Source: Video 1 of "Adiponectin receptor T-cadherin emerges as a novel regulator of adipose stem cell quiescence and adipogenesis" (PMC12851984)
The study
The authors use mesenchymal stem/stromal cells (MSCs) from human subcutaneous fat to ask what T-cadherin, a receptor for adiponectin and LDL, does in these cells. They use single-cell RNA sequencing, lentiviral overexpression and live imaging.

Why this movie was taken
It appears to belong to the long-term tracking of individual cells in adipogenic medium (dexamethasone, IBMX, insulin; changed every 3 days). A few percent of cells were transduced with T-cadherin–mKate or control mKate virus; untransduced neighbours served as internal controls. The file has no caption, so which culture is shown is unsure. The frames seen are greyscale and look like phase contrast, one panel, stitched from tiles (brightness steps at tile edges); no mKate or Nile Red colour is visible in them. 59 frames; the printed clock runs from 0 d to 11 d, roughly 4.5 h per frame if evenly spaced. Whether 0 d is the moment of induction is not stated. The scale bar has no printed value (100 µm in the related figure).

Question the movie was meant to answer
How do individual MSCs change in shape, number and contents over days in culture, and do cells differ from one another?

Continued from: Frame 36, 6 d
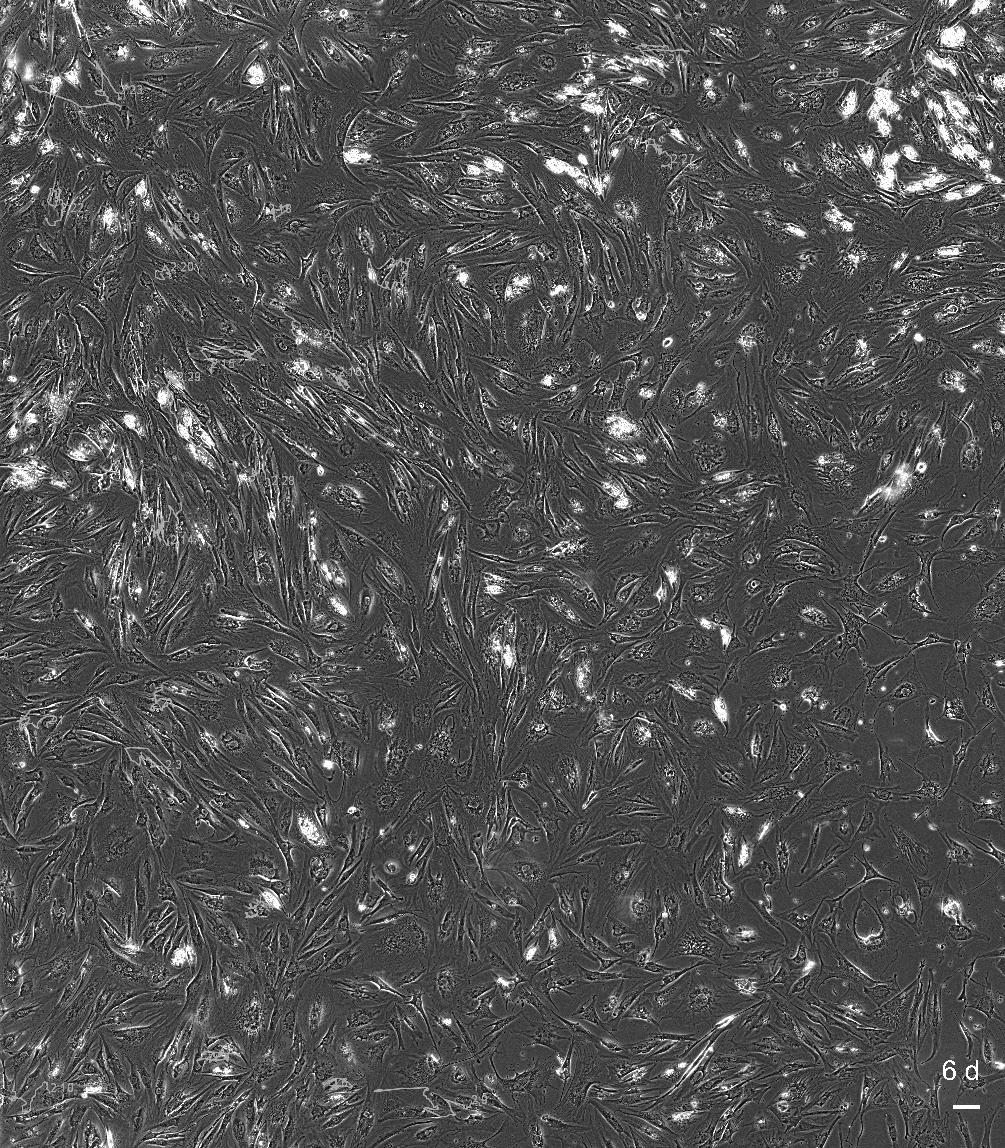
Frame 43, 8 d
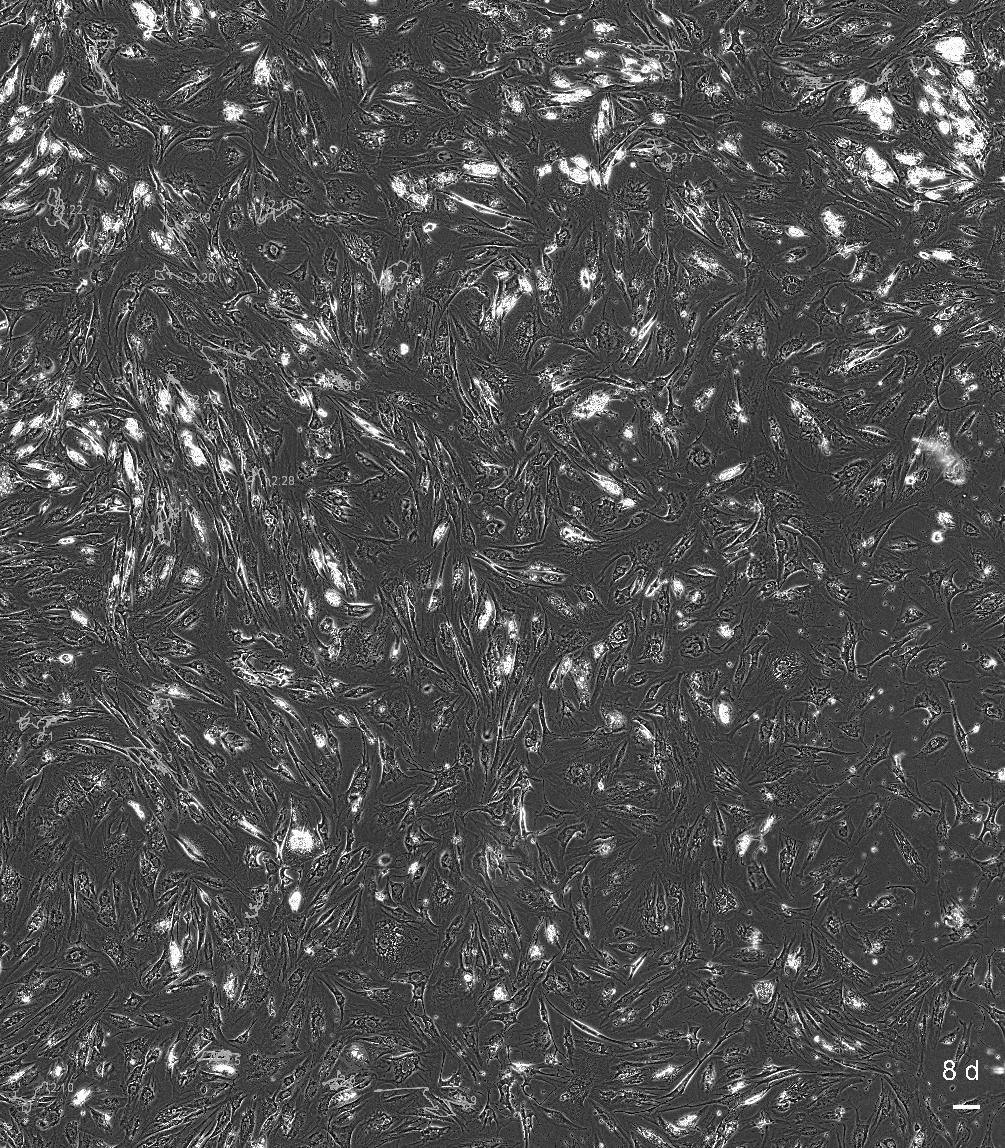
More stromal cells join the granular population over days 6 to 8, while most of those already bright keep their contents. In the upper right half, several elongated cells that were only faintly granular at 6 d fill gradually and stand out as bright ovals by 8 d, and bright bodies across the field rise from about 95 to 140. This staggered entry suggests that cells commit at different times, probably because they differ in starting state or PPARγ activity. Slower lipid accumulation in some cells, or thickening alone, could look similar.

Some bright bodies, including one right of centre in the sparser lower half, hold their place throughout, as expected of long-lived lipid stores. The once-long cell above centre stays compact until late in the interval, then becomes irregular and less solid as it creeps about one scale bar away, while a bright body below it lengthens. Compact shape is therefore less fixed than it looked at 6 d, and a loaded cell can still crawl; retained granules are the better marker.

Many spindles look shorter again and local alignment falls steadily from its peak at the turn to day 7, consistent with a cycle tied to feeding. The lower right is now covered nearly throughout, though its cells remain more widely spaced.

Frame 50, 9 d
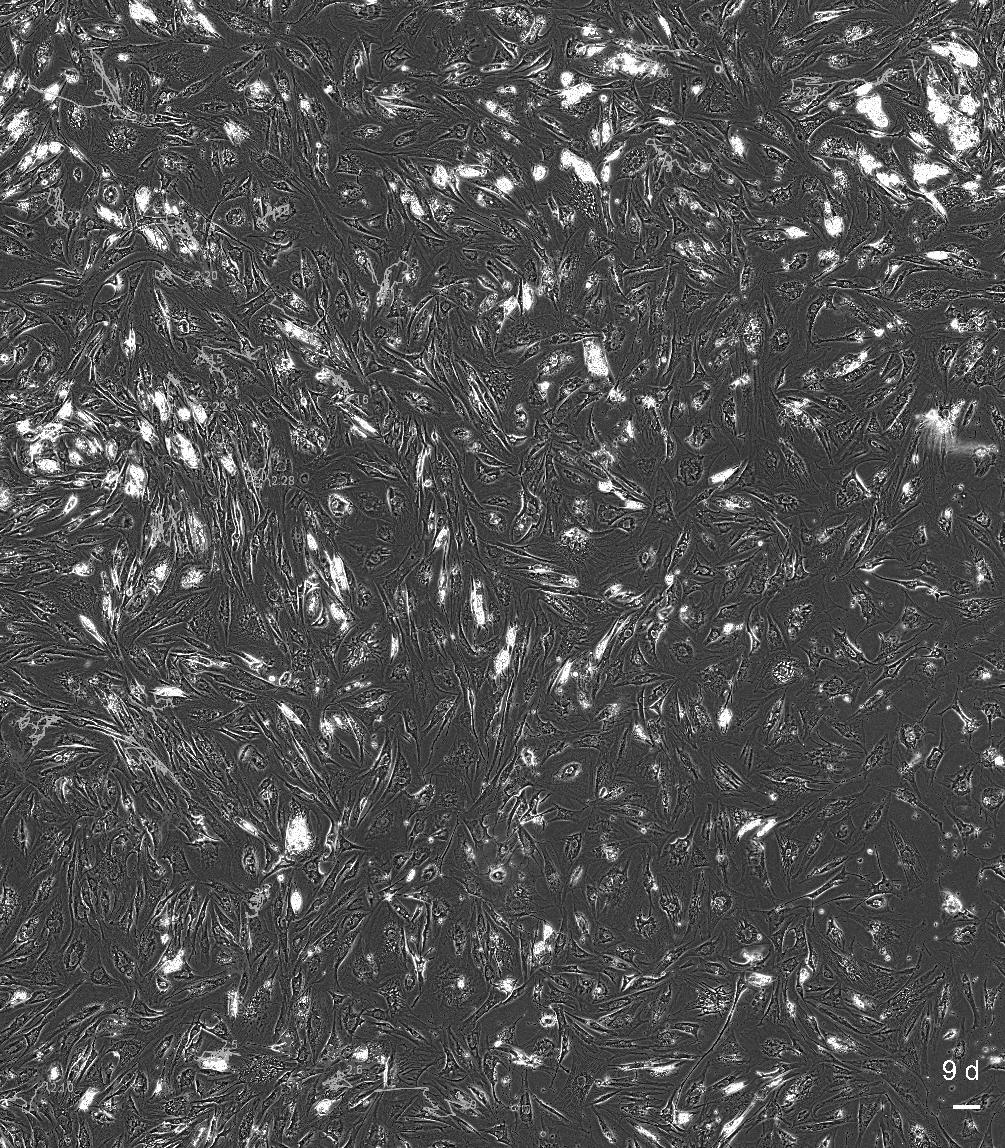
The granular stromal cells now mostly consolidate rather than multiply: the typical bright body grows by about a fifth while their number rises by less than a tenth, and most of the surrounding spindles show no comparable gain. The increase is proportionally greatest in the lower half, which had lagged. The cell above centre that had become irregular by 8 d fills out again and ends as a large, solid, bright body, so its loosening was temporary; meanwhile it travels more than a scale bar further, so carrying a load has not stopped it crawling. Below centre, an elongated granular cell also condenses into a bright oval. Droplet growth or fusion would probably do this, with perilipins and CIDE proteins controlling storage, but renewed contraction would also thicken and brighten a cell.

Shape still varies among loaded cells. Right of centre, a narrow granular cell spreads into a broad fan yet keeps its granules, which supports contents over outline as the marker.

Bright cells pack more tightly at the upper right and in the left-hand stream, leaving their borders hard to resolve. A few round, bright bodies at the right disappear around the turn to day 9, but loose bodies overall do not fall and the dish shows no step like those on days 3 and 6. A medium change is therefore not evident here, and spindle alignment barely changes. The lower right stays less crowded than the rest.

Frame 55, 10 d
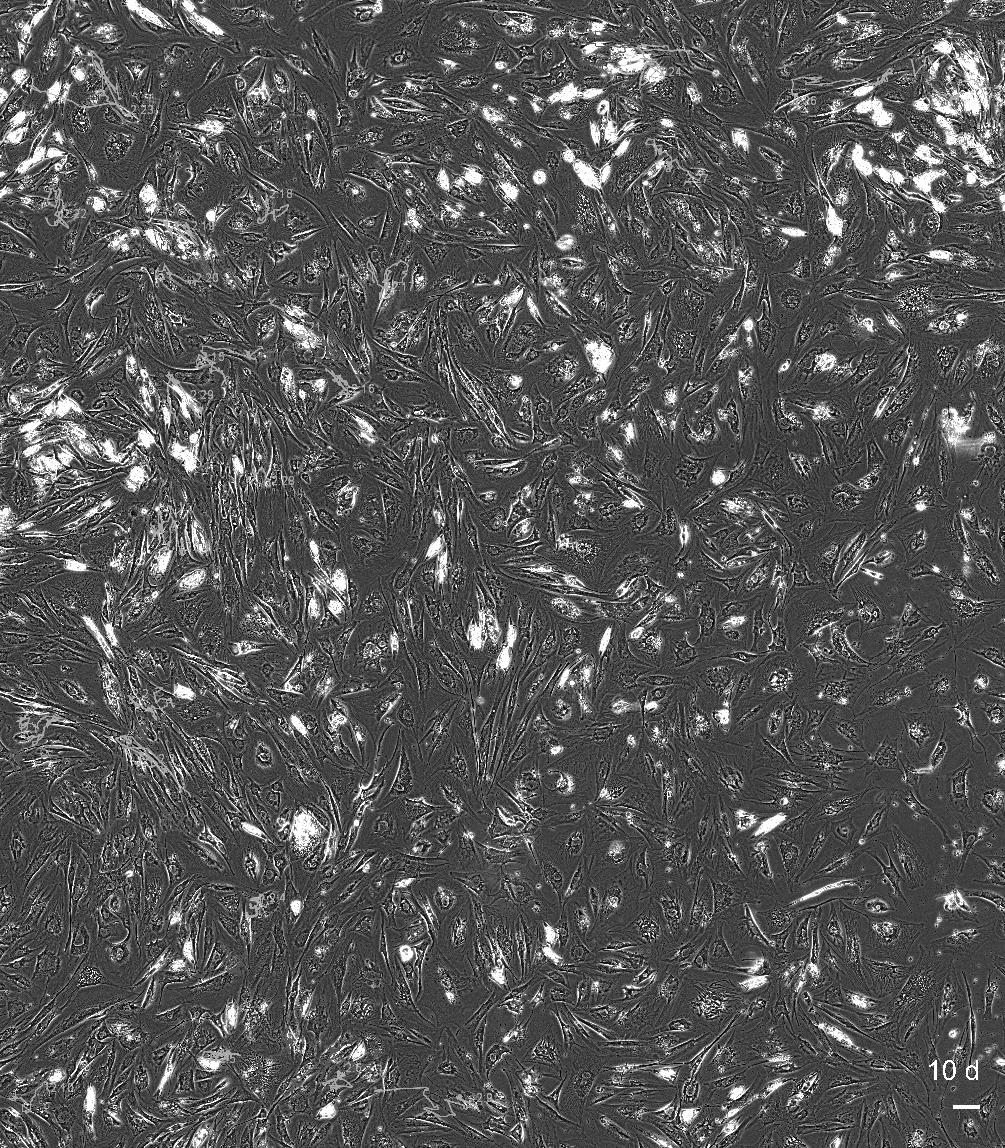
The loaded stromal cells mostly keep their granules while reshaping, so this looks more like continued filling and maintenance than an abrupt new wave of conversion. Bright bodies still rise slowly, part of which comes from a small contrast step. In the left-hand stream, discrete bright ovals first become more solid, then partway through day 10, between two frames, some turn angular or streaked, with their edges running together. The upper-right clump similarly changes from solid bodies to a streakier, more granular mass. At that moment the background brightens and the field shifts slightly, as in the earlier probable medium changes, so the dish was probably handled again, nearly four days after the last time. These cells may therefore regain traction and stretch with their lipid still inside, though a new focus, pulling or overlap within a crowded layer could look similar. The spindles, unlike before, do not become better aligned, so fresh medium alone does not guarantee that response.

Individual cells show that contents and outline vary independently. The loaded cell above centre alternates between an oblong and a rounder body, while the large one at lower left broadens and shows more internal texture, possibly from flattening that lets separate droplets be resolved. Neither loses its bright contents. Most surrounding cells remain spindles or flat, modestly granular cells, so shared medium still has not made the population uniform by 10 d.

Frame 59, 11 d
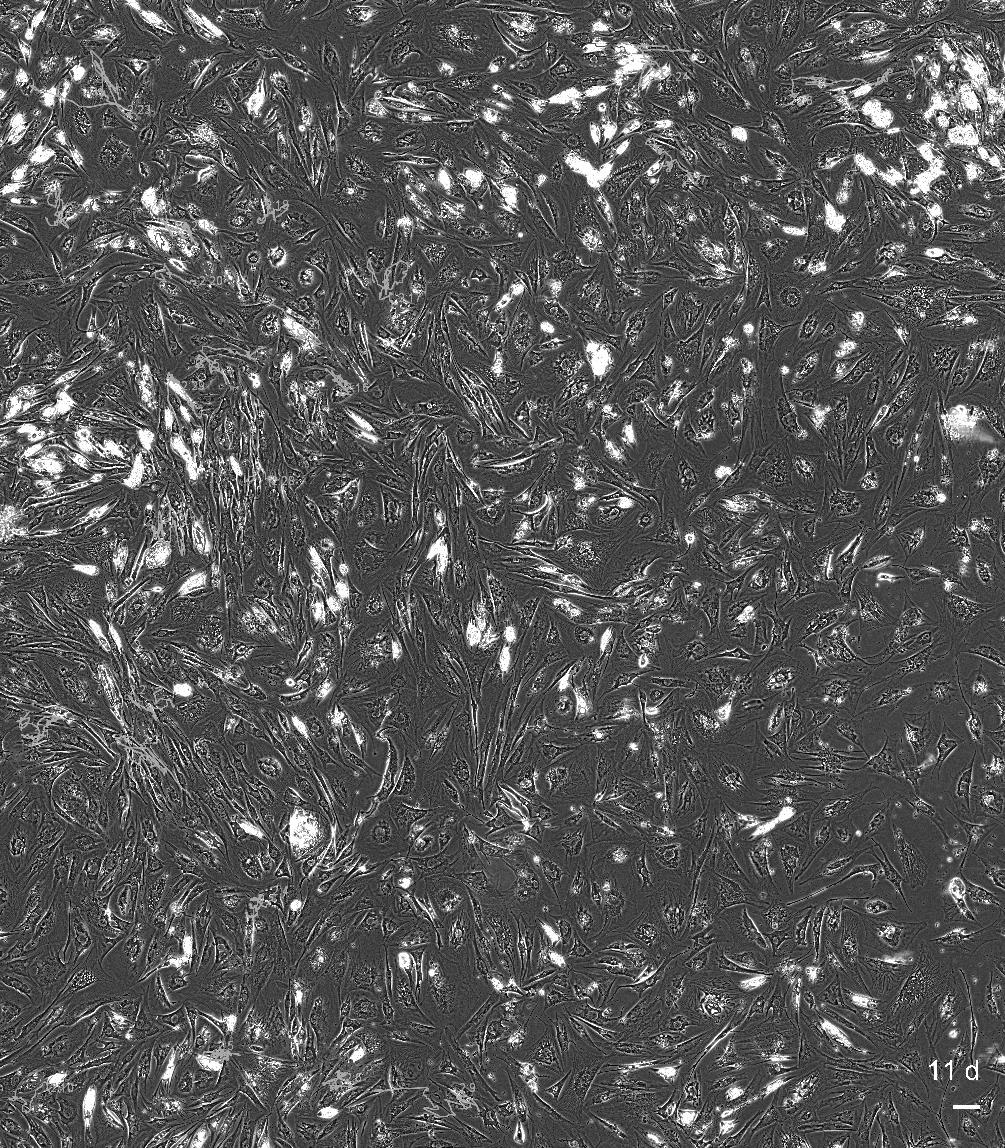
The loaded stromal cells end the movie keeping their contents while still changing shape, with no new wave of conversion in this last stretch: the area held by bright cells levels off around the turn to day 11. At the upper right, the streaky, granular mass separates late in the interval into compact, bright bodies with clearer gaps, so the day-10 loosening was at least partly reversible. The left-hand stream also ends with more discrete ovals, after fluctuating. Renewed contraction against weak adhesions probably draws these cells in, though a focus change could sharpen their borders.

The large loaded cells above centre and at lower left now stay in place and stay bright, as expected of stable lipid stores. Right of centre, a broad, granular cell becomes narrower and more irregular but keeps some bright contents. Near the upper centre, a rounded cell becomes a close pair and the two then flatten, which is probably a late division, so not every cell has left the cycle.

By 11 d, shared medium has left loaded cells beside spindles and modestly granular neighbours. The lower right is now largely covered but holds fewer loaded cells than the upper half. Without a visible reporter, T-cadherin cannot be linked to either outcome.

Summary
Human fat-derived stromal cells balance actomyosin tension and adhesion, which favour spindles, against an adipogenic programme in which, in other work, PPARγ drives lipid storage. At 0 d most cells are spindles. A single pulse of rounding peaks about half a day in, probably division, and by 2–3 d many cells are shorter and granular. Late on day 3 much of the population stretches out and realigns, just after the dish was evidently handled, so this rounding is not commitment. From days 4–5 a minority becomes persistently bright. More cells join through days 6–8, those already bright then fill further, and the bright area levels off near 11 d at roughly twenty times its early day 3 extent, though a contrast step late on day 3 prevents an exact ratio. Loaded cells keep changing outline: the large one at lower left holds its place from 3 to 11 d, while the one above centre crawls about three scale bars between 6 and 10 d. By the end they are most concentrated in the upper-right clumps and left-hand stream, beside persistent spindles. The sparse lower right fills in steadily and is mostly covered by 7–8 d, though less crowded. If this is the adipogenic culture, the granules are probably lipid.

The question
The movie answers it partly. Individual cells clearly differ: the 5, 9 and 11 d frames show bright, granule-filled cells beside spindles and flat, modestly granular cells in shared medium. Shape often reverses, whereas dense contents tend to persist, as the lower-left cell shows at 3, 5, 9 and 11 d. Cell number is answered weakly: the first-day pulse, a probable late division and the filling of sparse ground suggest proliferation, but crowding, migration and loose bodies prevent a reliable count. Contents are granular, but without stain they are not proven to be lipid, and the brightest cells saturate, so their later gain cannot be measured. T-cadherin's effect is not answered, because no reporter is visible.

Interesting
Bright cells are denser in the upper-right clumps and left-hand stream, which hold about two-fifths of the bright area in about one-sixth of the field. Most tracked cells crawl within small areas, so conversion in place, from local signals, density or shared ancestry, could explain this better than gathering by migration. But some cells travel further, including a loaded one, so I am moderately sure of the pattern and less of the cause. Lineage barcoding and plating at different densities would separate these.

The spindles stretch and align abruptly late on day 3 and late on day 6, then relax. Each jump coincides with a step in the whole field's position and background, as if the dish were taken out for feeding. A third such step on day 10 brings no realignment, and alignment was already rising before the second. I am fairly confident of the handling, but not that fresh medium is the cause. Shifting the feeding times, a sham handling, or exchanging conditioned medium would test it.

Early granularity predicts later loading imperfectly: the long cell just above and right of centre fills between 3 and 5 d, while a broad granular cell just below centre stays modest. A broad granular cell at upper right even contracts to a bright ball by 3 d and flattens again. Some granules may be vesicles, or lipid in uncommitted cells. I am moderately sure the fates differ. Live lipid dye with a PPARγ-activity reporter would test whether activity predicts them.

